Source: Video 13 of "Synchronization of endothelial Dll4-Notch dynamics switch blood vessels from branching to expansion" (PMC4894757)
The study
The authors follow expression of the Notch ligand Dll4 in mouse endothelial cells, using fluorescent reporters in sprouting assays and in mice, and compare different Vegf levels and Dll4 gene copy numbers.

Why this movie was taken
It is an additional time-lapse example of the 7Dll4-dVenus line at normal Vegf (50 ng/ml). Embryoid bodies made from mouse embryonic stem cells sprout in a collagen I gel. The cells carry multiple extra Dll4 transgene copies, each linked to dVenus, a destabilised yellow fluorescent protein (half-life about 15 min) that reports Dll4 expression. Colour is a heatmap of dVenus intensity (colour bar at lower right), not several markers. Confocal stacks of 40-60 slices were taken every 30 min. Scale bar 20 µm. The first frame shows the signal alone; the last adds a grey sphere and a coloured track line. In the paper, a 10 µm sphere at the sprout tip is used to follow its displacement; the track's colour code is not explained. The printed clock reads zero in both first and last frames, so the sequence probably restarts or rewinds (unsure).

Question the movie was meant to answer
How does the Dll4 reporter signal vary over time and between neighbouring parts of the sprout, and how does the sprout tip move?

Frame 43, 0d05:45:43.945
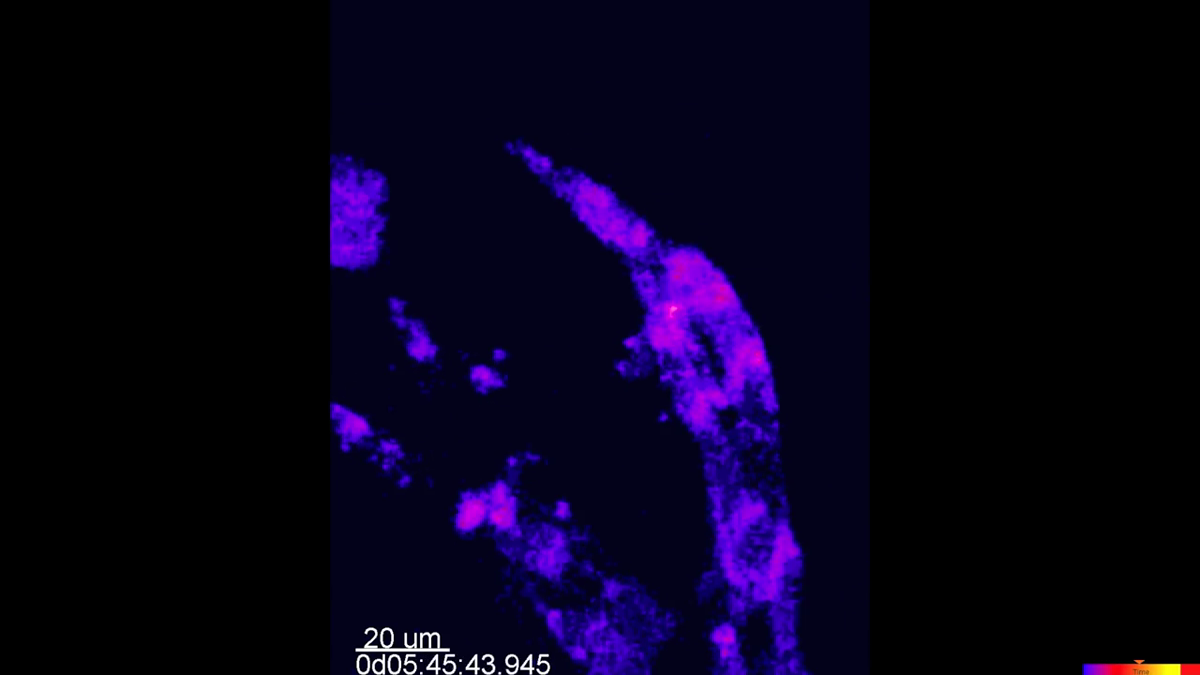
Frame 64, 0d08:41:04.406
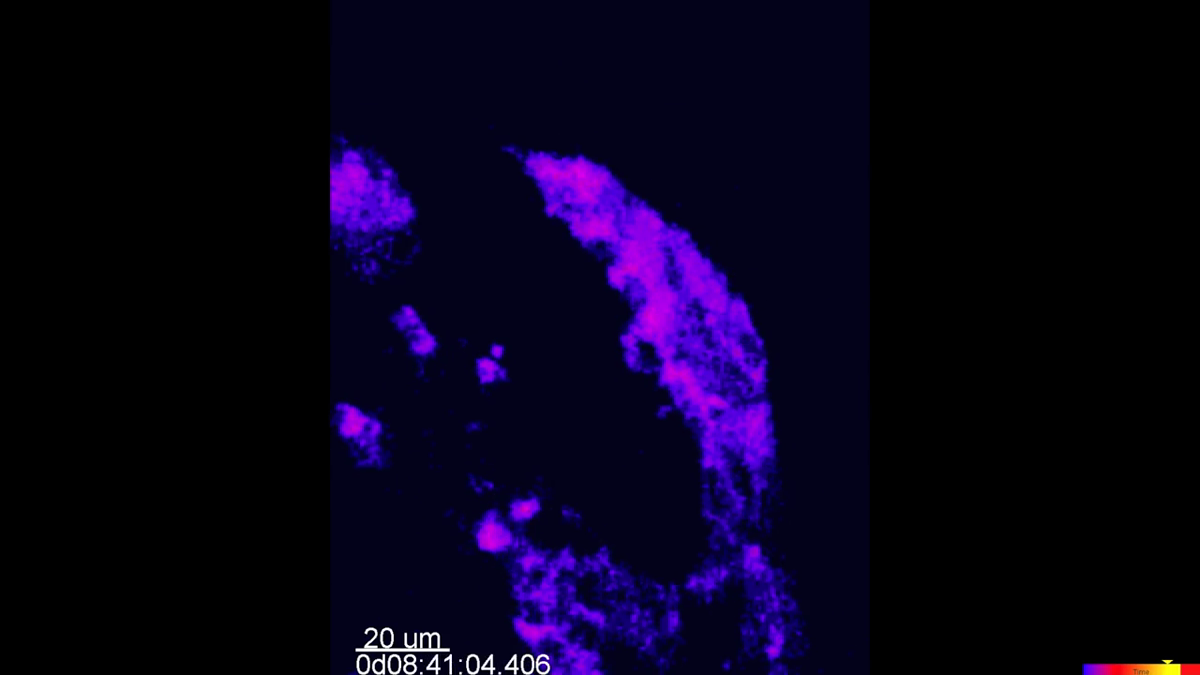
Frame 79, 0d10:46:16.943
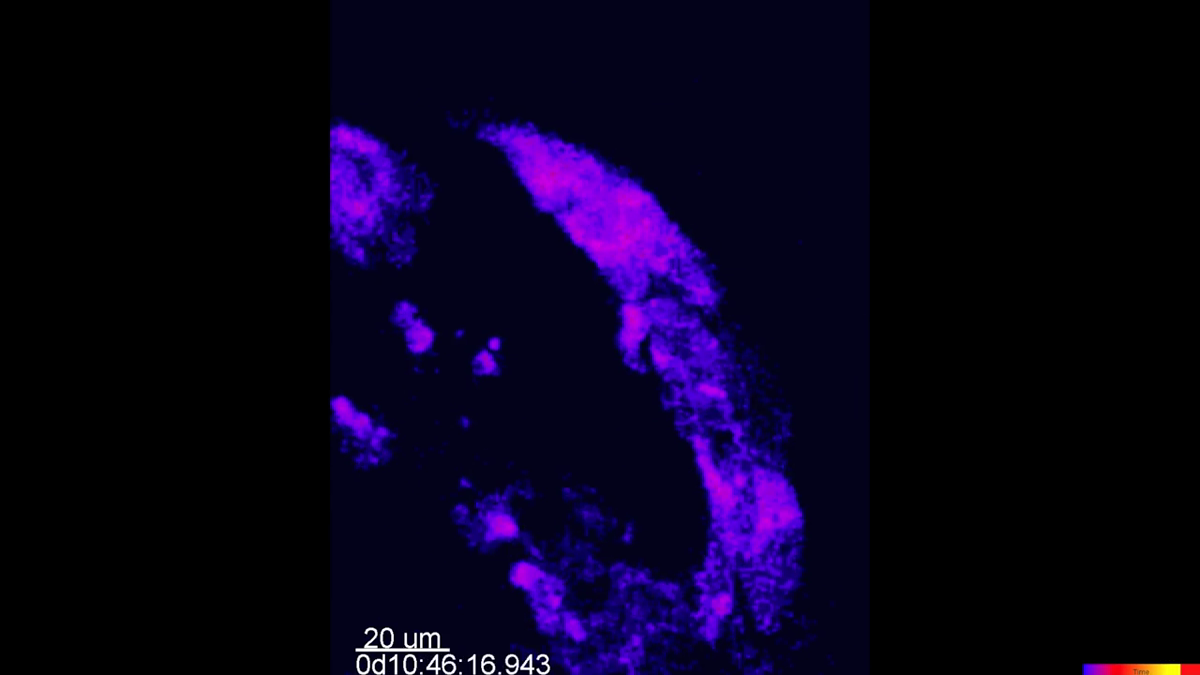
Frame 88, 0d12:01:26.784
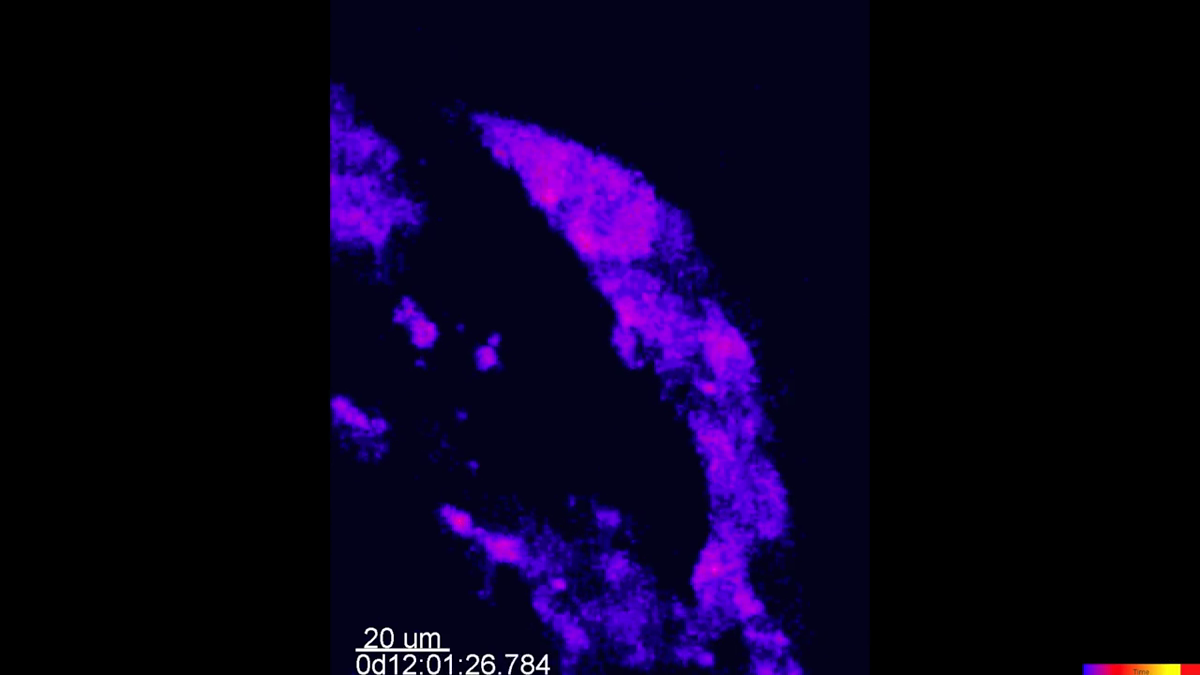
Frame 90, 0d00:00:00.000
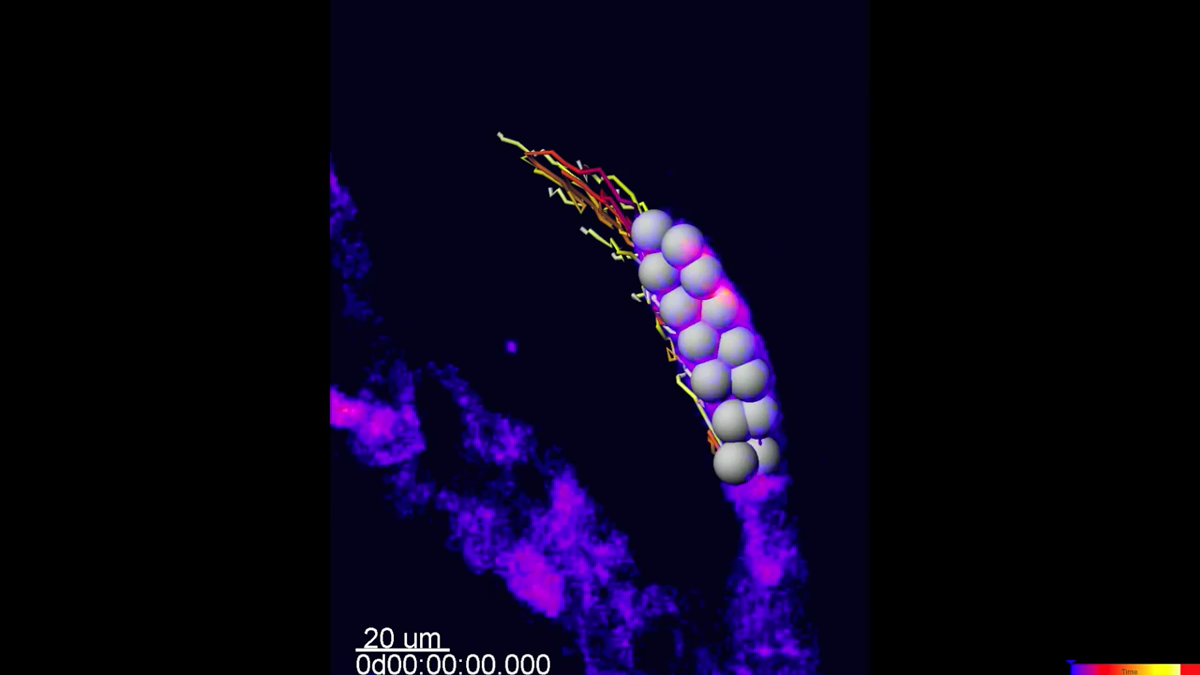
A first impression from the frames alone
A place-bound Dll4 hotspot recurs beside a stationary bud while the rest of the sprout rearranges. Seen: a small bud is visible by about 4 h 55 and hardly moves for hours, while the tip retracts and re-extends and bright bodies shift along the stalk. A local dVenus peak lies beside it near 5 h 45, about 7 h and most sharply at 9-10 h, and it persists dimmer to 12 h. Inference: if cells exchange past this site, Dll4 may be raised by the location, such as matrix adhesion, a contact or an aborted branch point, rather than belonging to one cell. A single anchored cell with pulsing Dll4 is the simpler alternative. Either would be a Dll4 maximum tied to a static structure instead of the advancing tip.

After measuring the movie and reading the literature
Bright Dll4 patch ends up beside stationary bud
In one movie, a small bud on the side of a growing vessel sprout stays put for hours, but the bright Dll4-reporter patch said to mark that place starts about 11 µm away and shifts onto the base of the bud without pulsing, so a rearranging bright cell, or a handover between two cells, explains it better than a special place that switches Dll4 on.

First the limit: whether one cell or several carry the signal cannot be tested, because the movie has no nuclear or membrane marker and no z-stack. Everything below rests on one event in one movie.

The question was whether a fixed spot beside a stationary bud repeatedly switches on Dll4 while cells flow past. The bud is real. It appears at about 4 h on the inner side of the sprout, and its outer edge moves only 2 µm between 4.6 and 10.4 h while the tip advances, withdraws and advances again.

The bright patch is also real: at or above the 97th percentile of the sprout in 16 of 16 time points from 5.8 to 12 h. But it is neither fixed nor recurrent. At 5.8 h its peak lies in the trunk, 10.8 µm from the bud edge; from 9.2 h it sits 4-5 µm away. Stage drift does not account for this. The bud neck was dim from 5.0 to 6.7 h and brightened once, reaching its maximum at 9.2 h. The peak's displayed brightness barely changes (CV 4%), so the "recurrences" are glimpses of a continuous maximum at successive positions.

How it got there is only partly clear. The peak drifts smoothly for about 4 µm until 8.8 h, then steps 2.8 µm at 9.2 h, when a weaker peak remains on the trunk side. Sideways movement of one bright cell or cell part is the simplest account (about 50%). A handover between two cells (20%) and overlap in the projection (15%) remain open. Induction by the place is less likely (10%), since the patch ranked as high before it arrived.

Some results speak for something unusual. This is the only distinct long-lived bright peak in its sprout, against one in Video 7, which also moved, and none in Videos 12 and 8. A window on its path beats 96.5% of positions, though it was chosen after seeing it; the neck itself is matched by 17% of sprout positions and 20% of edge positions. None of the four other movies shows such a bud. The bud could be a cell remnant: bodies nearby stay bright for hours.

The paper does not report this. It plots 14 moving spheres for this movie, and the bud lies outside them. It does say that Dll4 varies in individual sprout cells, and endothelial cell mixing is well documented (PMC6594931). Matrix-induced Dll4 is a lead seen only as a citation. The result corrects the first reading and is low in interest.

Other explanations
(1) Handover: a second cell at the bud neck brightens as the trunk-side patch fades. For: two peaks at 9.2-10 h (x=640 and x=669 to 663) and a 2.8 µm step. Against: the x=642 shoulder rises gradually and the main peak drifts toward it before the step. ~20%. 
(2) Overlap in the projection of cells at different depths. For: projected stack, a dark gap between bud and trunk that opens and closes. Against: one compact peak over many time points. ~15%, not excludable without z. 
(3) Place-induced Dll4 (matrix, contact, aborted branch). For: once at the neck the patch stays within about 5 µm of the bud edge from 9.2 to 12 h, and it is the only long-lived peak. Against: equally high rank when 11 µm away; neck dim for the first ~2.5 h after the bud was clear (4.6-7.1 h). ~10%. 
(4) Hotspot as autofluorescent or dying-cell material, ~5%. For the bud itself, a cell remnant is ~25%: bodies nearby stay bright and still for hours (CV 10%), unexpected for a 15-min reporter in dead material, and compact bright DAPI bodies lie beside fixed 7Dll4 sprouts; against, the bud stays attached and fills by 10 h. 
(5) Anchored cell with pulsing Dll4: the peak is neither anchored nor pulsing; under 3%. Bleaching, repeated frames and saturation do not produce the pattern.

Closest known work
Nearest opened: PMC4894757 (source): dVenus varies in individual moving cells of sprouts. Same reporter and system; no stationary bud or sideways arrival described. PMC6594931 (opened passages): endothelial cells in sprouts mix, overtake, U-turn and slow near the tip or at bifurcations; same kind of rearrangement, no Dll4 reporter. PMC8909174 (opened passages): measures DLL4 among other genes after integrin beta4 depletion and lists Stenzel 2011 (EMBO Rep), titled as basement membrane inducing Dll4/Notch signalling; Stenzel was not found in the searches and not opened, so it is a lead only. Search openings only: PMC4654812, PMC4961802 (overtaking, rearrangement), PMC5913301, PMC9114529 (immobilised Dll4 directs sprouting, opposite causal direction), PMC11455968 (stiffness and Notch in silico). Left as new: only the single instance of a long-lived bright patch ending beside a bud.

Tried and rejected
Fixed-disc intensity at the neck: one rise, no recurrence. Fixed-window persistence against matched positions: neck not exceptional, 17-20% equal it; post hoc path window is high, top 3.5%. Debris registration: drift does not explain the shift. Peak tracking: my first count suggested many long-lived peaks in this movie (12 of 57 tracks), but merging shared points leaves 1 distinct object here, 1 in Video 7, 0 in Videos 12 and 8, so I dropped the claim that such peaks are common. Profile test for movement versus handover: drift to 8.8 h, step with two peaks at 9.2 h, hence not decided. Backward tracking before 5.8 h: origin not established. Linear fold changes not attempted, colour map uncalibrated.

